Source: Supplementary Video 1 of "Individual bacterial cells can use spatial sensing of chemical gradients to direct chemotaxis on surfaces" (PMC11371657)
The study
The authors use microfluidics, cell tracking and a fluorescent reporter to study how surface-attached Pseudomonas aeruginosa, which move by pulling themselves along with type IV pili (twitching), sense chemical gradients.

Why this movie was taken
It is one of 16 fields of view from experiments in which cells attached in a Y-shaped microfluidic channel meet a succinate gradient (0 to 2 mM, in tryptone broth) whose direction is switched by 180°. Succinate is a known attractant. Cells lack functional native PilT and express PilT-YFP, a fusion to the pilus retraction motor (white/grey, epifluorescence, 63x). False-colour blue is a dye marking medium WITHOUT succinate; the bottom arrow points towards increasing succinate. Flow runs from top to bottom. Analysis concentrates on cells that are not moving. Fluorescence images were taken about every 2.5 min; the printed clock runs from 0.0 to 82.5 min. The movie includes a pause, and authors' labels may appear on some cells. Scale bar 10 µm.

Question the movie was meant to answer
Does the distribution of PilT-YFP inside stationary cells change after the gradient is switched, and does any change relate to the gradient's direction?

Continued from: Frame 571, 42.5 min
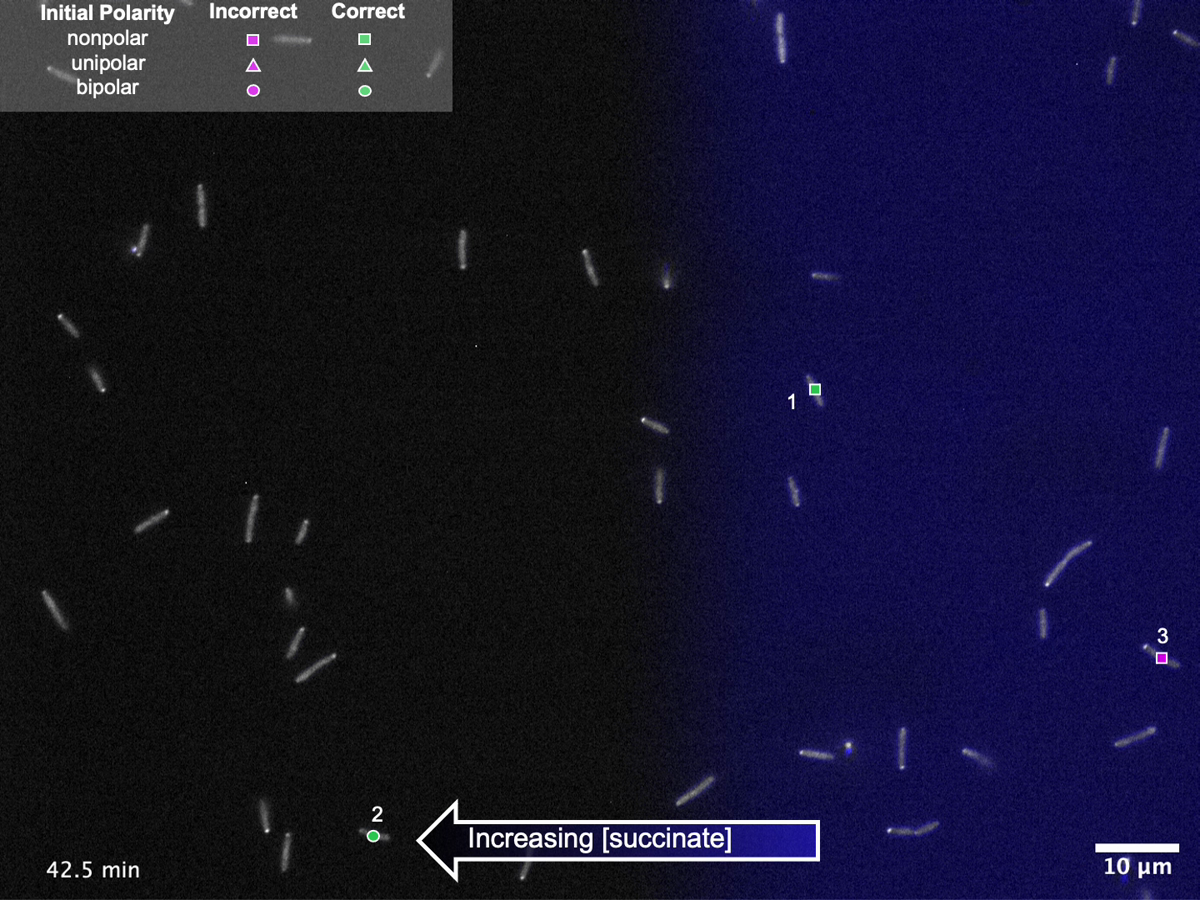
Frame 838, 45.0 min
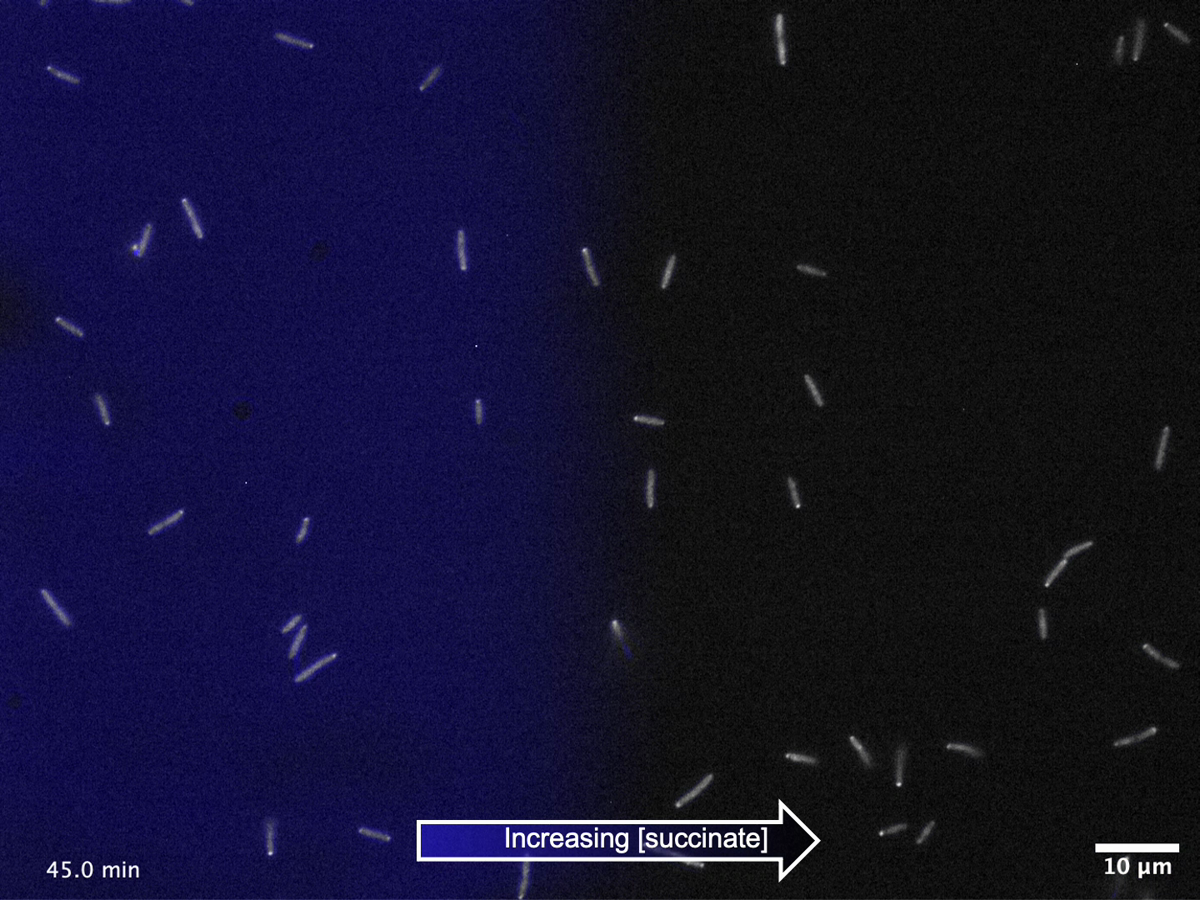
The cells now face a reversed gradient, but their PilT-YFP has not visibly reversed with it. The dyed, succinate-free stream occupies the opposite side, so cells well inside the old succinate stream lose it and those well inside the other gain it. That change over time reaches both poles of each cell; only the difference along the cell gives direction. The boundary has also moved about 15 µm, so cells between its old and new positions probably keep much of their succinate while the slope across them flips. They offer a cleaner test of direction.

Cells 1–3 hold position. Cell 3's spot, still well above its other pole, stays at the same end, which now faces away from succinate; cells 1 and 2 remain fairly even. Polarity therefore outlasts the switch by at least this first image, probably because moving motor between poles takes longer.

Several cells entering succinate have crept 1–2 µm in the old up-gradient direction, bright pole first, though part of that step may precede the switch. The rod crawling down the old gradient keeps its heading, which now points toward succinate without any reversal. Meanwhile the two daughters beyond the boundary separate, and a nearby rod apparently divides too, so growth continues through the switch.

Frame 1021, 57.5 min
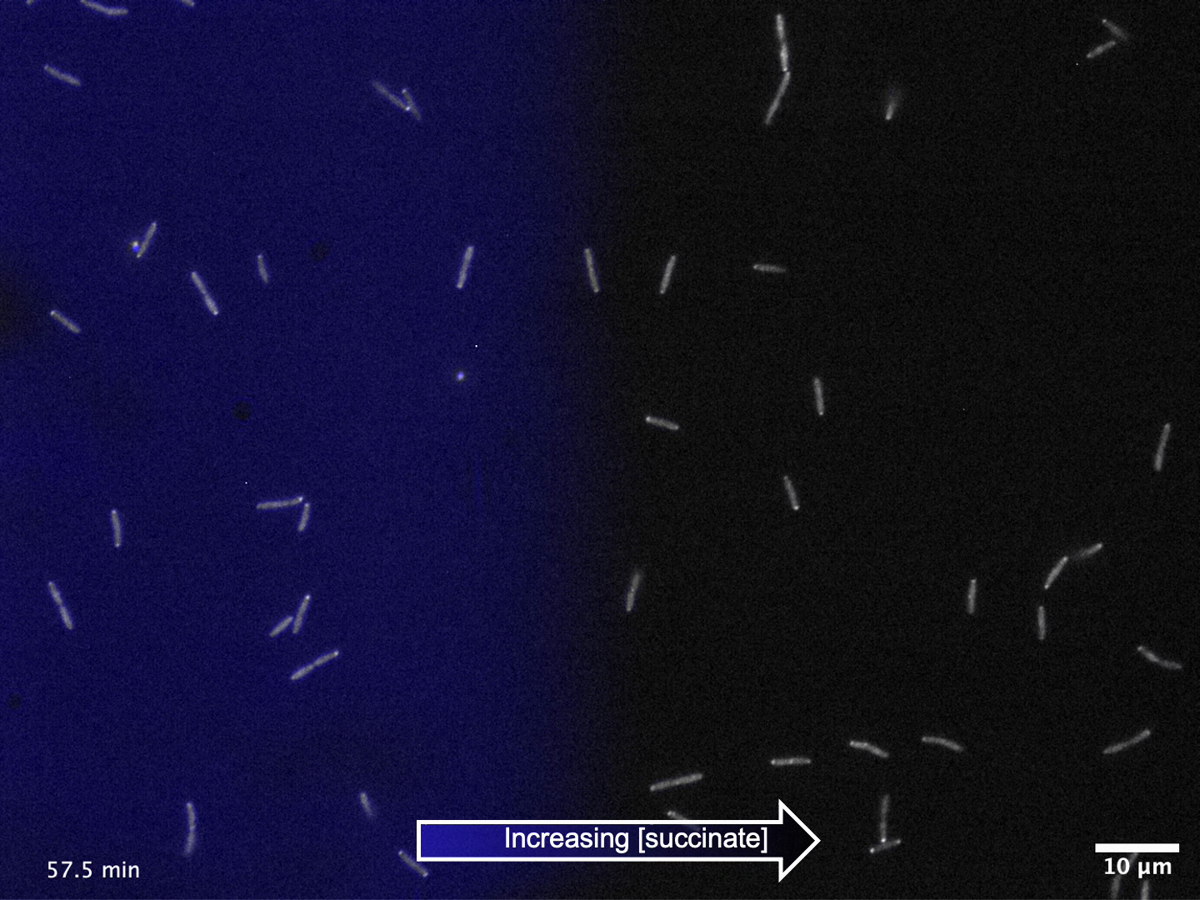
About 12 min after the reversal, some nearly stationary cells shift PilT toward the pole now facing succinate, though modestly or briefly. Cell 2, in the dyed stream and lying near the gradient axis, starts with even poles. By 50 min its pole facing away has dimmed by about a quarter, leaving the succinate-facing pole 1.6 times brighter; the poles even out again as it creeps about 6 µm downstream and toward succinate. Cell 1's downstream, slightly succinate-facing pole flares to nearly twice the other at 55 min. That spot itself brightens, although the far end is out of focus, and the imbalance mostly fades by 57.5 min. A boundary rod whose upstream pole, slightly away from succinate, was almost twice as bright at 45 min becomes even by 57.5 min. Cell 3 keeps its spot at the wrong end.

Motile cells are less clear. The rod already heading this way before the switch goes another 14 µm toward succinate at the same pace, bright pole first, until it meets a neighbour, so this is persistence rather than response. Just beyond the boundary, one cell creeps in the old direction, then from about 50 min backs 2–3 µm toward succinate with its spot apparently trailing. Another goes about 5 µm down-gradient behind its bright pole.

A newly attached rod in the dyed stream divides and loses its downstream daughter.

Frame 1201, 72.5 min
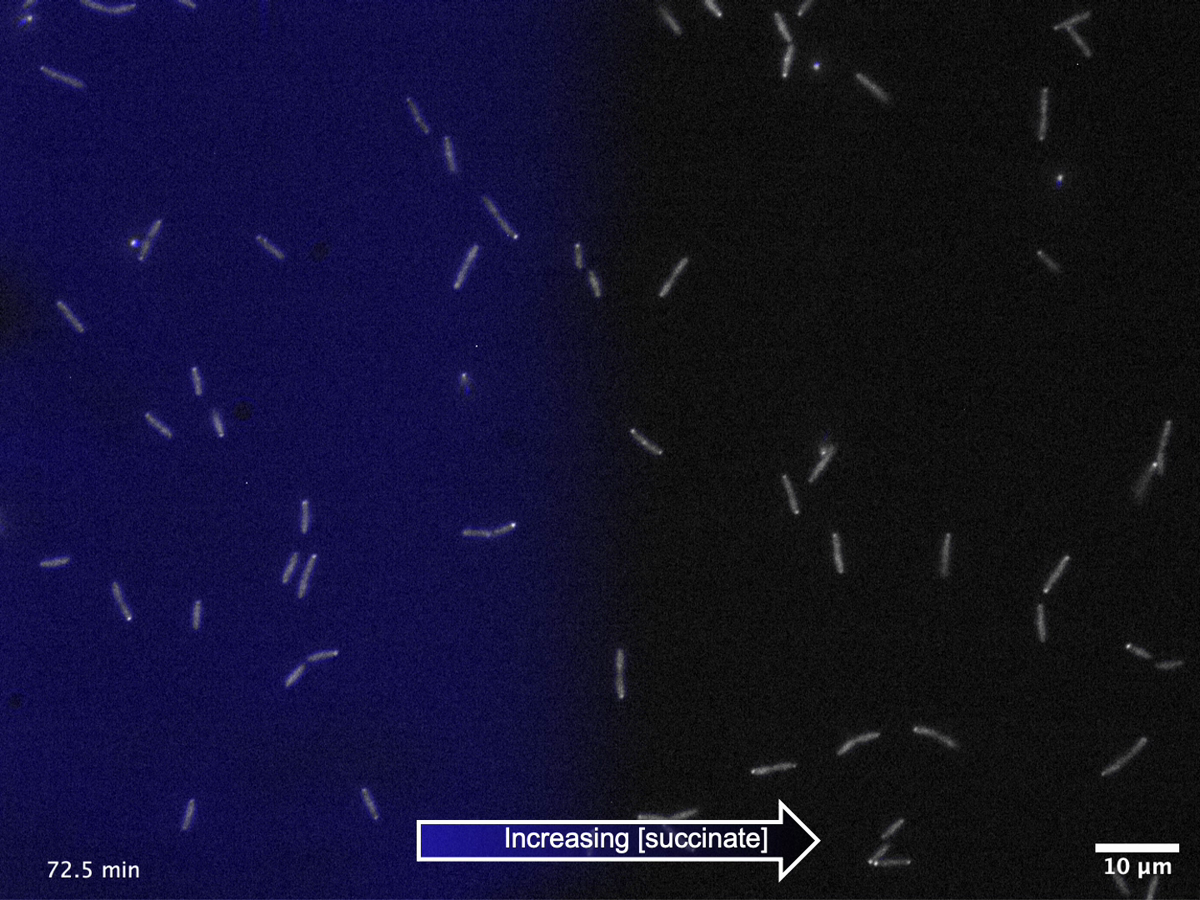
Around 27 min after the reversal, the cells still respond unevenly. The strongest up-gradient mover, on its pre-switch heading, passes the neighbour it had met and pulls itself about another 25 µm toward succinate, its PilT-rich pole always in front. Another dyed-stream cell, which barely moved before the switch, slides about 20 µm downstream and toward succinate, bright pole leading, possibly helped by flow. But just past the boundary, the cell that had backed toward succinate reverses again, giving up 3–4 µm behind its bright pole before pivoting, so that earlier reversal was not a lasting commitment.

Among nearly stationary cells, the boundary cell that had evened out briefly favours its upstream pole again, is about 1.3 times brighter at its downstream, slightly succinate-facing pole at 65–67.5 min, then evens and divides by 72.5 min, so preparation for division could contribute. A rod just inside the dyed stream has largely lost the excess at its downstream pole, which faces slightly away from succinate; it returns only at 67.5 and 72.5 min. Cell 3 instead stays about twice as bright at the pole facing away until it divides by 70 min. Several others divide too, their brighter spots mostly at old poles, limiting how long each stationary cell can be followed.

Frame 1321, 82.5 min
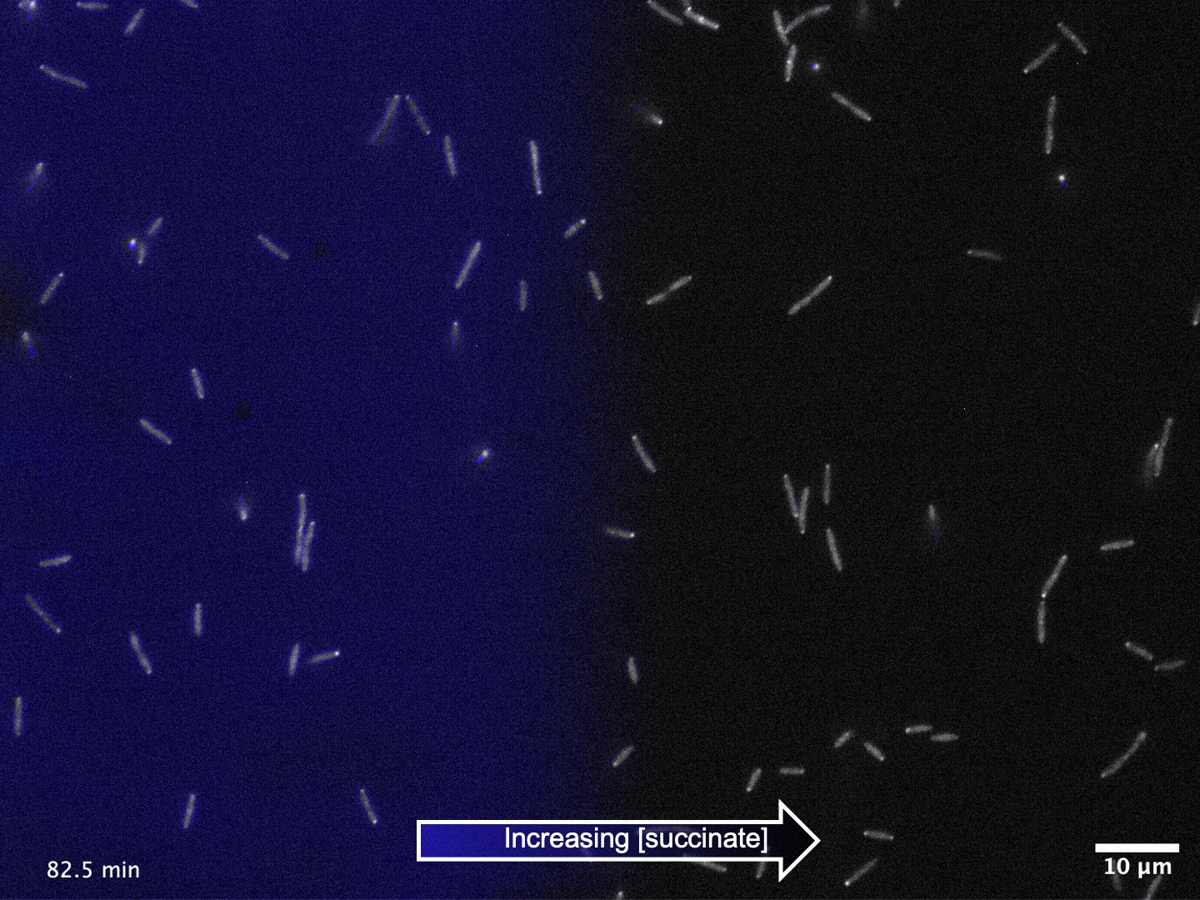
The cells keep dividing about 37 min after the reversal, and division is now splitting up the very cells being followed. In the dyed stream a kinked cell, the strong up-gradient mover noted earlier, separates between 77.5 and 80 min. The front daughter keeps the bright PilT-YFP spot at its old pole. Its front end has advanced about 14 µm over the interval, at roughly 0.7 µm per min before the separation and 2–2.5 after, perhaps because it no longer drags its sister, and it passes the middle of the boundary into richer succinate. The rear daughter vanishes.

At least four other rods split, including both arched cells on the succinate side, so many cells now have a young pole that has had little time to gather motor. A rod just past the boundary swings toward the gradient axis as it constricts, with no clear winner between its poles.

Several stationary rods in the dyed stream keep their positions and nearly even poles. On the succinate side, one rod keeps its upstream, succinate-facing pole brighter, but it was so long before the switch as well. This field thus shows persistent polarity and a few suggestive shifts; any gradient bias needs quantified comparison of stationary, undivided cells across all fields.

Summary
*Pseudomonas aeruginosa* cells pull themselves over the surface with pili, and PilT-YFP shows where the retraction motor gathers. From 0 to 42.5 min, under the first gradient, most cells held diffuse motor plus spots at one or both poles, with no obvious common bias toward succinate. Moving cells usually led with their PilT-rich pole, yet travelled in mixed directions. One moved about 8 µm upstream between 17.5 and 32.5 min, which flow cannot explain.

By 45.0 min the gradient had reversed, but polar patterns persisted in that first image. Between 47.5 and 57.5 min a few nearly stationary cells shifted motor toward the pole now facing succinate, modestly or briefly. Motile cells stayed mixed: the strongest up-gradient mover was already on that heading before the switch, one cell backed toward succinate and then reversed again, and another went down-gradient. Other cells kept their polarity. Growth and division continued throughout, adding young poles and interrupting the record of single cells.

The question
This movie answers only partly. PilT-YFP distribution does change in some stationary cells after the switch. Cell 2 went from even poles to 1.6 times brighter at the succinate-facing pole at 50 min, then moved toward succinate. Cell 1's slightly succinate-facing pole reached nearly twice the other at 55 min, partly because the other end was out of focus. A boundary rod lost an almost twofold excess at its away-facing pole by 57.5 min and leaned the other way at 65–67.5 min before dividing. Cell 3 stayed about twice as bright at the wrong pole. This fits the authors' marks for cells 1–3 (two correct, one incorrect). Against this, a long stationary cell swapped its brighter pole between 0 and 5 min with no switch, and the few stationary cells followed across the switch here show no clear average bias. In two other fields of this study the authors mark 24 of 25 repolarising cells as correct. That supports a link to gradient direction, but this field alone does not establish it.

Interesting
First, dividing cells keep PilT-YFP at old poles while new poles stay dim (2.5, 42.5 and 82.5 min). Motor polarity may be inherited and could mask gradient responses. I am fairly sure of the pattern. Tracking pole age over successive divisions would test it.

Second, a bright pole usually leads, but one cell backed toward succinate with its spot apparently trailing (50–57.5 min). Motor accumulation may not equal active pulling. I am moderately sure; focus could mislead. Imaging labelled pili alongside PilT-YFP, every few seconds, would test it.

Third, after some divisions one daughter remains while its sister disappears (5.0, 57.5 and 82.5 min). Daughters may differ in adhesion, perhaps through unequal cyclic-di-GMP, which other work in this species traces to a phosphodiesterase partitioned unequally at division (PMC3861689). I am unsure, because flow could remove either cell by chance and identities are uncertain across 2.5 min gaps. Faster imaging with a cyclic-di-GMP reporter, comparing loss by pole age and flow position, would test it.

